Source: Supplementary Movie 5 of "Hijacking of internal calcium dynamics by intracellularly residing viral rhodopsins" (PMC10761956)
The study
The authors express OLPVR1, a light-sensitive rhodopsin from a giant virus of algae, in Xenopus oocytes, human cells and Xenopus laevis tadpoles, and test what illumination does to the cells and to the animals' behaviour.

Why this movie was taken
It belongs to the tadpole behaviour tests and shows a control animal. One cell of a two-cell embryo was injected with lacZ RNA instead of OLPVR1 RNA (1 ng in the movie description, 250 pg in the Methods). The tadpole was filmed 4 days later, in a 35 mm dish under a trinocular microscope with a video camera. One prolonged application of green light (510-530 nm, about 35 s) is given. No paralysing or anaesthetic drug is mentioned for this movie. The frames are greyscale, a single view, with no fluorescent marker described, no printed clock and no scale bar. Many frames are duplicates. The frame rate and the moments of light on and off are not stated.

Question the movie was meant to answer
Does the behaviour of a lacZ-injected tadpole differ between darkness and green light?

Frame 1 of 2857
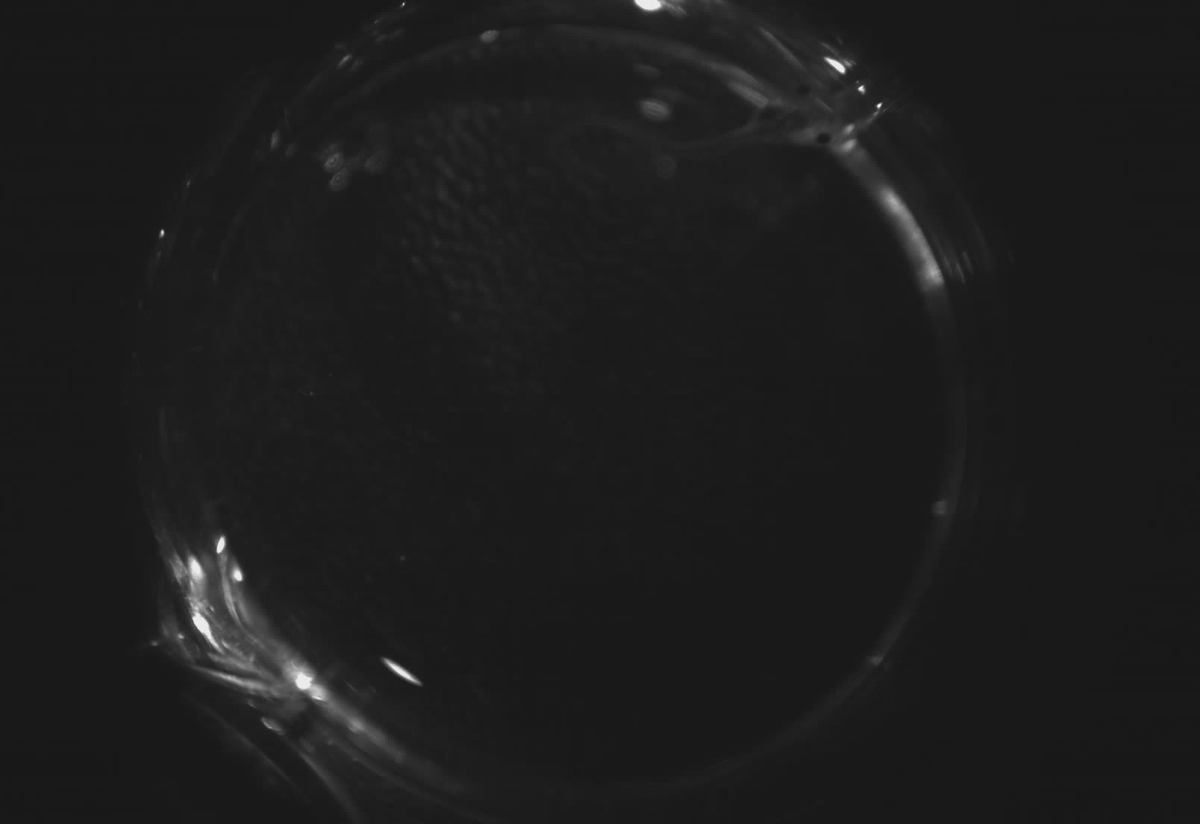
The system is a free-swimming *Xenopus laevis* tadpole, four days old, whose nervous system and muscles already form a working locomotor circuit. In tadpoles of about this age, skin sensory neurons, the lateral eyes and the pineal eye feed hindbrain neurons. These drive spinal circuits that contract the left and right trunk muscle blocks alternately, bending the tail to swim. Between bouts, young tadpoles often rest, sometimes attached by cement-gland mucus.

This animal received lacZ RNA in one cell at the two-cell stage. The first cleavage usually separates left from right, so that cell's descendants probably fill mostly one body half. They would make β-galactosidase, an enzyme that does not sense light. The tadpole therefore has only its own photoreceptors, and the test asks whether green light, the injection itself or slight warming alters its behaviour without OLPVR1.

The dish is dim, which fits the dark baseline, although the light timing is not given. The tadpole lies with its head against the dish wall, and its faint tail is thrown into an S, with opposite bends along its length. Such a pose suggests a swimming wave travelling down alternately active trunk muscles, although one frame cannot show the motion; the next tail positions will.

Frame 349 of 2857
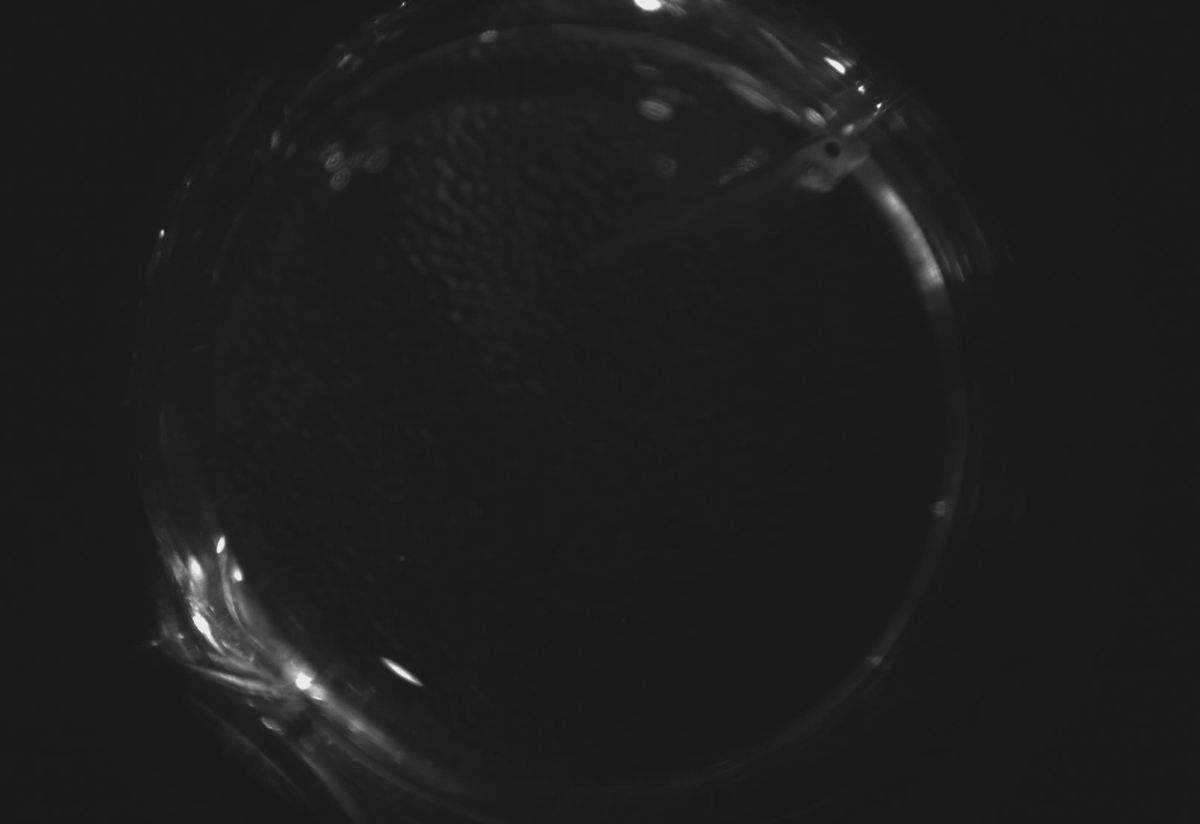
The tadpole is finishing a bout of swimming in the dark and then comes to rest. Over roughly the first 50 frames, probably about a second, its tail bends strongly to opposite sides in successive samples while the head is at the dish wall. The trunk muscles are therefore contracting alternately, and the motor system works without any stimulus light. The tail is nearly straight by about frame 56; it then swings slowly to a resting line, like a relaxed tail coasting.

In hatchlings, swimming usually stops when the head meets something solid: pressure on the head excites trigeminal sensory neurons, which recruit GABA-releasing hindbrain neurons that silence the swimming circuit [PMC8699619]. That fits a bout ending with the head at the wall, although it could also have run down spontaneously.

Once the strokes stop, the body slowly rolls. Two pigmented eyes are visible at first, a roughly dorsal view; later only one is clear and more of the pale flank and belly shows. Without swimming to keep it upright, the animal is probably settling onto its side, as resting tadpoles often do. Scene brightness is steady, so neither the bout nor its end is a response to the green light.

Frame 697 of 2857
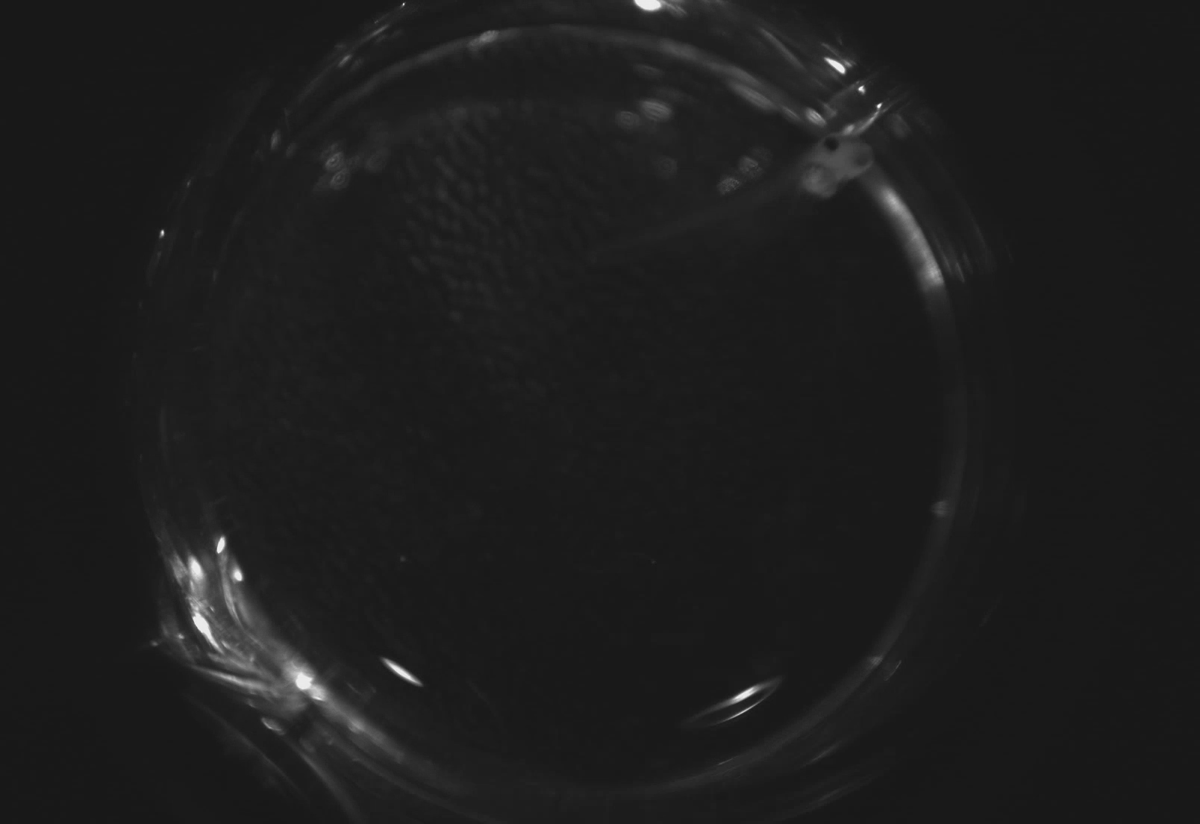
The tadpole completes its slow roll within roughly the first 70 to 100 frames and then stays at rest against the dish wall: its eye, trunk and straight trailing tail hold the same pose for the remaining three-quarters of the interval. The swimming circuit is therefore probably silent, with cement-gland mucus or contact with the wall perhaps helping to hold the animal.

In the last frames the head looks clearer and a new reflection appears on the opposite side of the dish, so a second light, probably the green stimulus, has just begun to reach the dish. At this first moment the tail is not bent and the body has not left the wall.

Green light lies within the range of *Xenopus* rod pigment, so the eyes may well detect it. In young tadpoles, pineal photoreceptors excite swimming mainly when light dims, so light onset need not start a bout. A delayed response remains possible.

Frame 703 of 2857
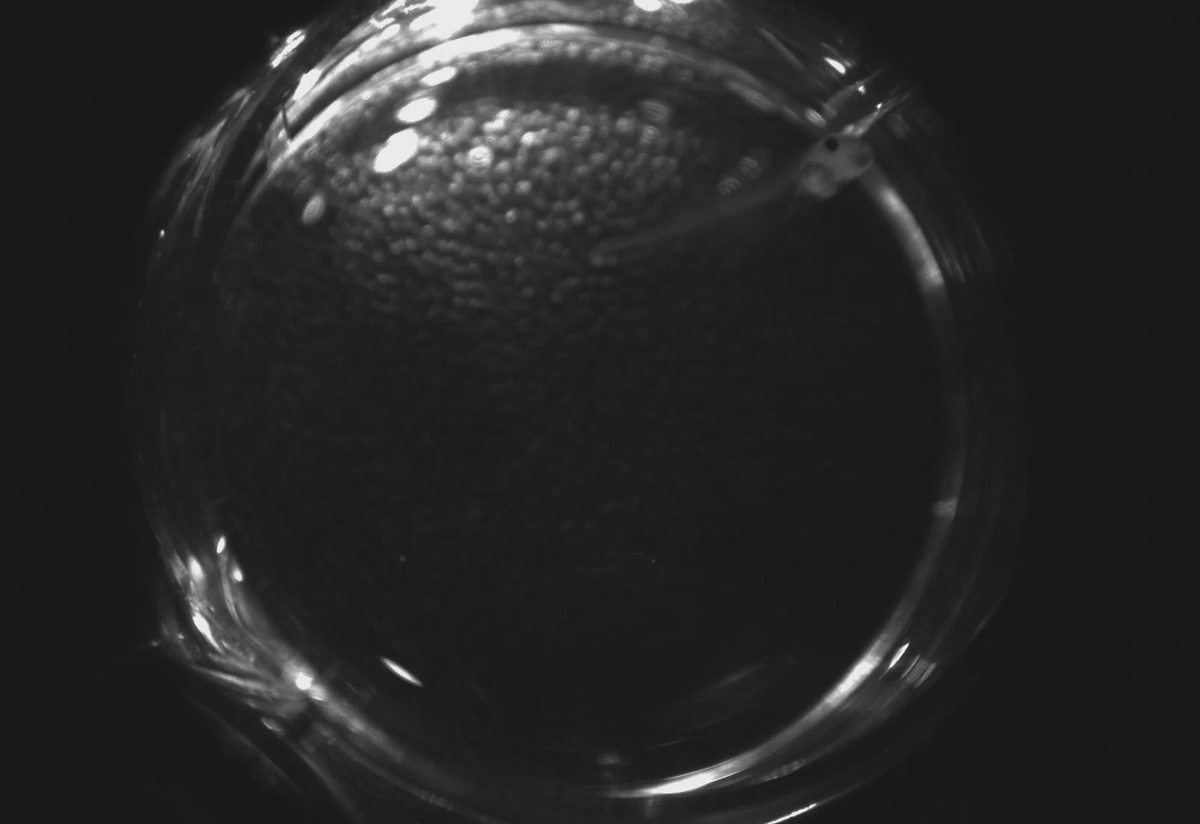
The tadpole stays at rest as the stimulus light begins to sweep into the dish: its head remains against the wall, the eye does not shift, and the tail, now easier to see out to its tip, still trails nearly straight along the same line. The trunk muscles therefore make no visible flexion, and no swimming bout starts within these few frames.

The dish brightens abruptly, continuing the onset seen a few frames ago. Most of this new light falls on the dish floor beyond the tail; the tail brightens moderately, and the head, which carries the eyes and pineal, hardly brightens further. The animal's main photoreceptors have therefore received only a modest step so far.

They could still be responding without any movement. Retinal and pineal signals must pass through brain and hindbrain neurons to reach the spinal circuit, and this interval, probably about an eighth of a second, may be too short to reveal a slower response.

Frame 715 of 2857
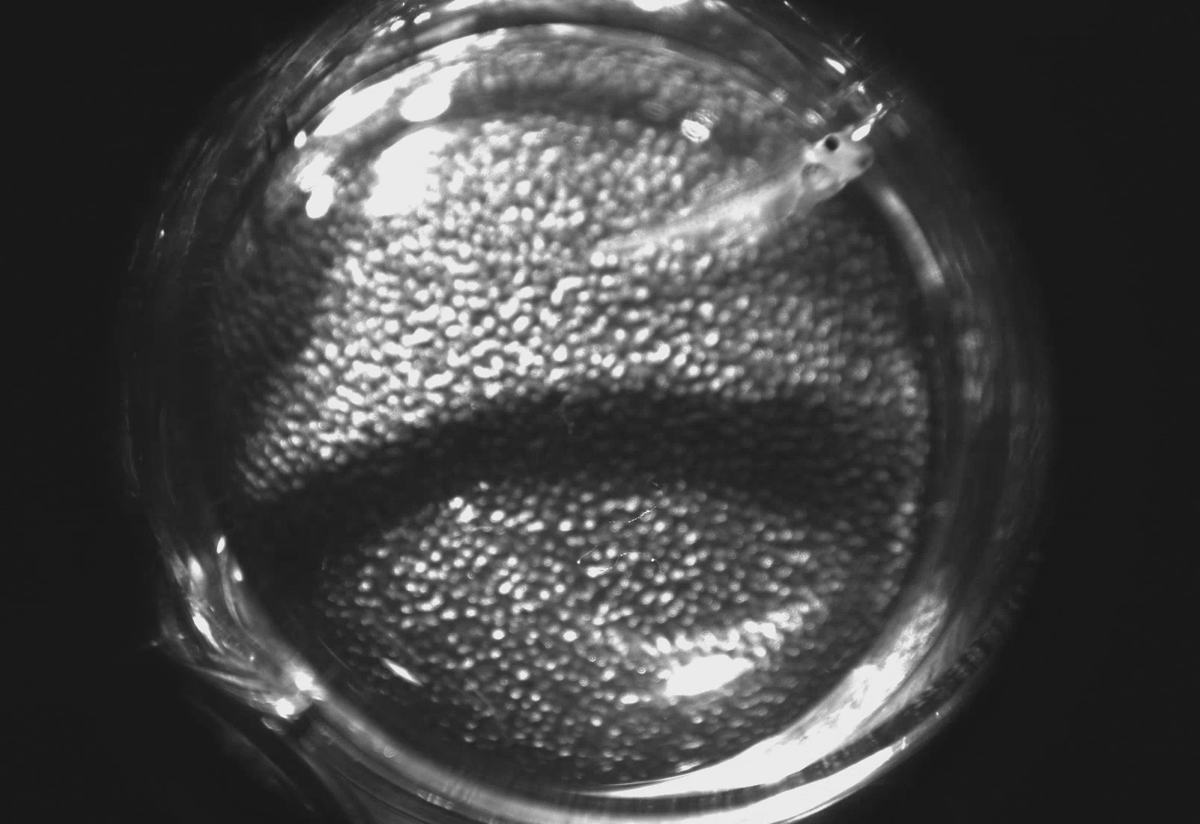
The tadpole remains at rest as the light reaches its head and trunk in full: its eye stays at the same point by the wall, and its tail trails along the same line with the tip in place. The trunk muscles show no visible flexion, so the spinal swimming circuit has probably not been recruited.

The head becomes roughly three times brighter within a few frames just after frame 703, so this is the abrupt light step for the eyes and pineal; the lit area then shifts, probably as the lamp is aimed.

The light now clearly falls on the animal, so lack of illumination is an unlikely reason for the stillness. The eyes may be signalling the change without triggering movement. Head and tail then dim by something like an eighth after the first bright moment, yet no bout follows; the pineal dimming response known from younger tadpoles may need a larger or longer fall in light. Without OLPVR1, no immediate movement is seen, but a delayed response remains possible.

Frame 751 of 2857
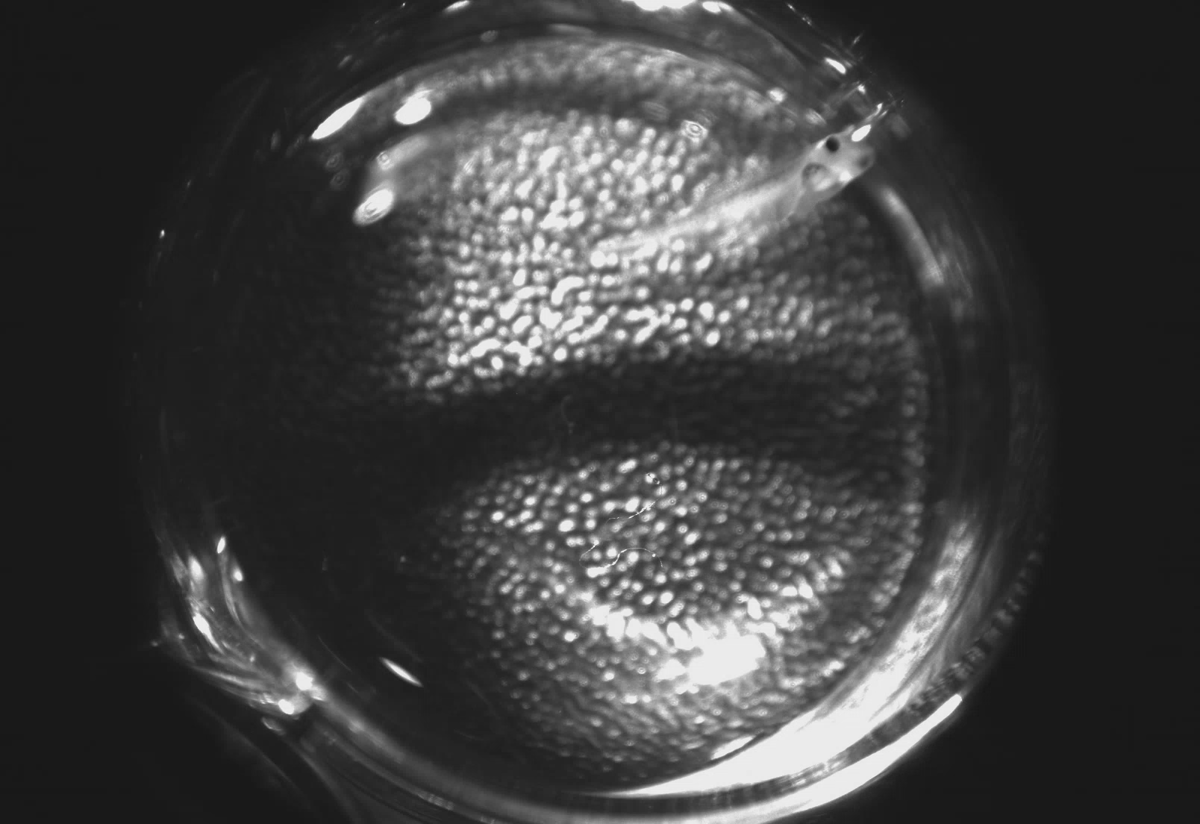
The tadpole keeps resting in continued light, with its eye at the same place by the wall and its tail trailing straight along the same line. The trunk muscle blocks show no visible flexion on either side, so the swimming circuit is still probably silent.

The lit area shrinks away from the opposite side of the dish by the last frame, probably because the lamp is being re-aimed, but the head, trunk and tail stay lit. The animal therefore gets sustained light rather than a clear dark step, and this is not a test of the pineal dimming response.

At roughly 48 frames per second, the rate implied by the stated 35-second exposure, the light has now been on for about one second. In hatchlings, swimming signals follow skin stimulation or light dimming after about a tenth of a second [PMC9810627]. A fast startle to light is thus increasingly unlikely in this lacZ control, but a slower response is not excluded.

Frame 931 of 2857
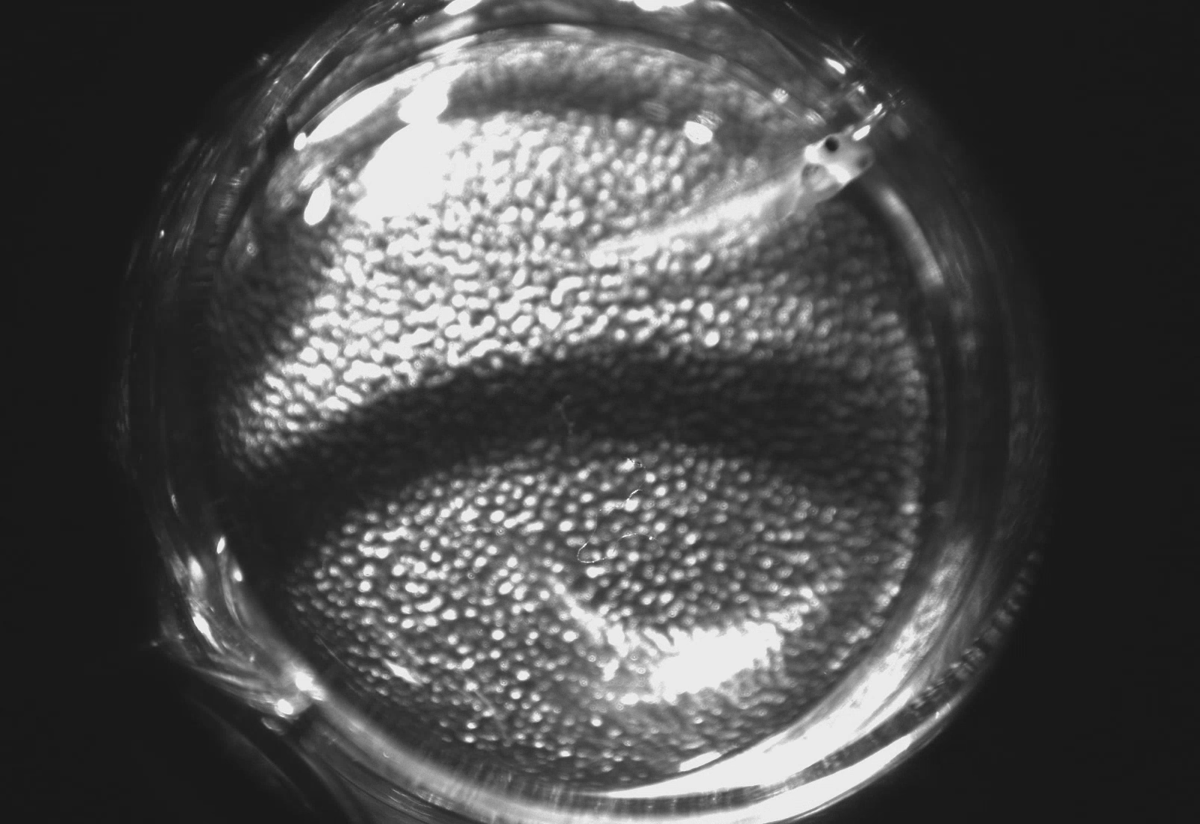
The tadpole keeps resting as the light spreads over more of the dish and grows brighter in steps. Its eye stays at the same point by the wall, and its tail holds the same line out to the tip. The trunk muscles show no visible bend on either side, so these brightness steps have probably not recruited the swimming circuit. A single brief twitch that returned to the same pose could be missed, but a bout like the one in the first second of the movie could not.

Fine threads in the water drift slightly while the body does not, which suggests weak flow, perhaps from skin cilia, warming or water still moving after the earlier swimming, and fits an animal held by mucus or wall contact.

At roughly 48 frames per second, light has now lasted about five seconds. Its own photoreceptors, probable β-galactosidase and any slight warming have together caused no evident movement. Stillness does not show that the eyes fail to detect the light, and much of the exposure remains.

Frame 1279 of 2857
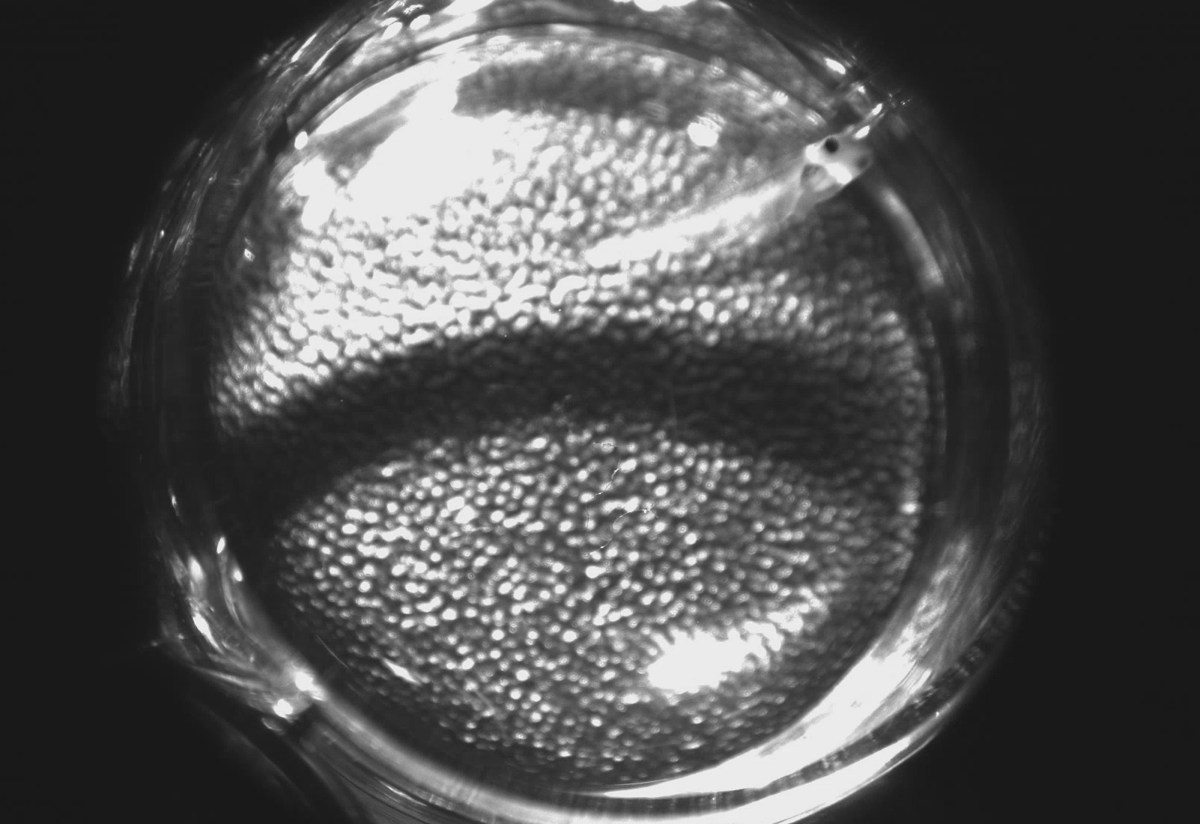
The lacZ tadpole stays at rest through this longer stretch of continuous light. Its eye remains at the same point by the wall, and its straight tail keeps the same line, with no bend to either side. At roughly 48 frames per second, the light has now been on for about 12 seconds, so even a slow light-driven swimming bout had time to begin. This makes a delayed response from the tadpole's own photoreceptors, or from gradual warming, less likely.

The threads in the water keep drifting and change shape while the body stays put, so the stillness is not a frozen recording, and mucus or wall contact probably still holds the animal.

The limit is that a resting control can show whether light starts movement, but not whether light would stop swimming. Paralysis is not the explanation: its swimming in the dark at the start shows that the spinal circuit and trunk muscles work.

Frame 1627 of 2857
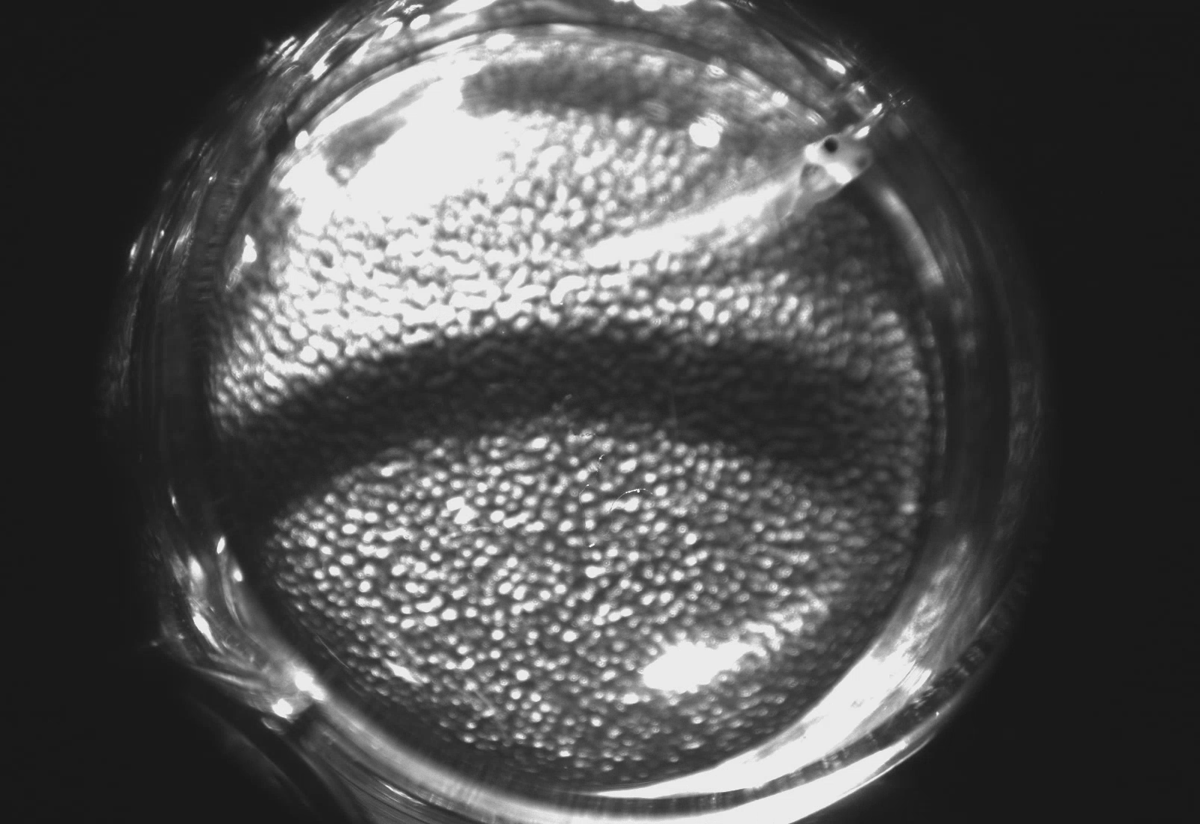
The lacZ tadpole does not visibly change: its eye stays at the same point by the wall and its tail keeps the same straight line, so its trunk muscles have probably not been driven into swimming. At roughly 48 frames per second, light has now lasted about 19 seconds, somewhat more than half of the stated 35-second exposure. More than half of the stimulus has therefore passed without an evident bout, which strengthens the case that steady light, the injection and any slow warming do not start swimming in this animal.

Its photoreceptors have probably adapted to the steady light, as vertebrate photoreceptors generally do, so a late response to continued exposure becomes less likely. Light-off will be the more informative moment: if the pineal dimming response known from younger tadpoles persists at this age, that fall in light could trigger movement without OLPVR1.

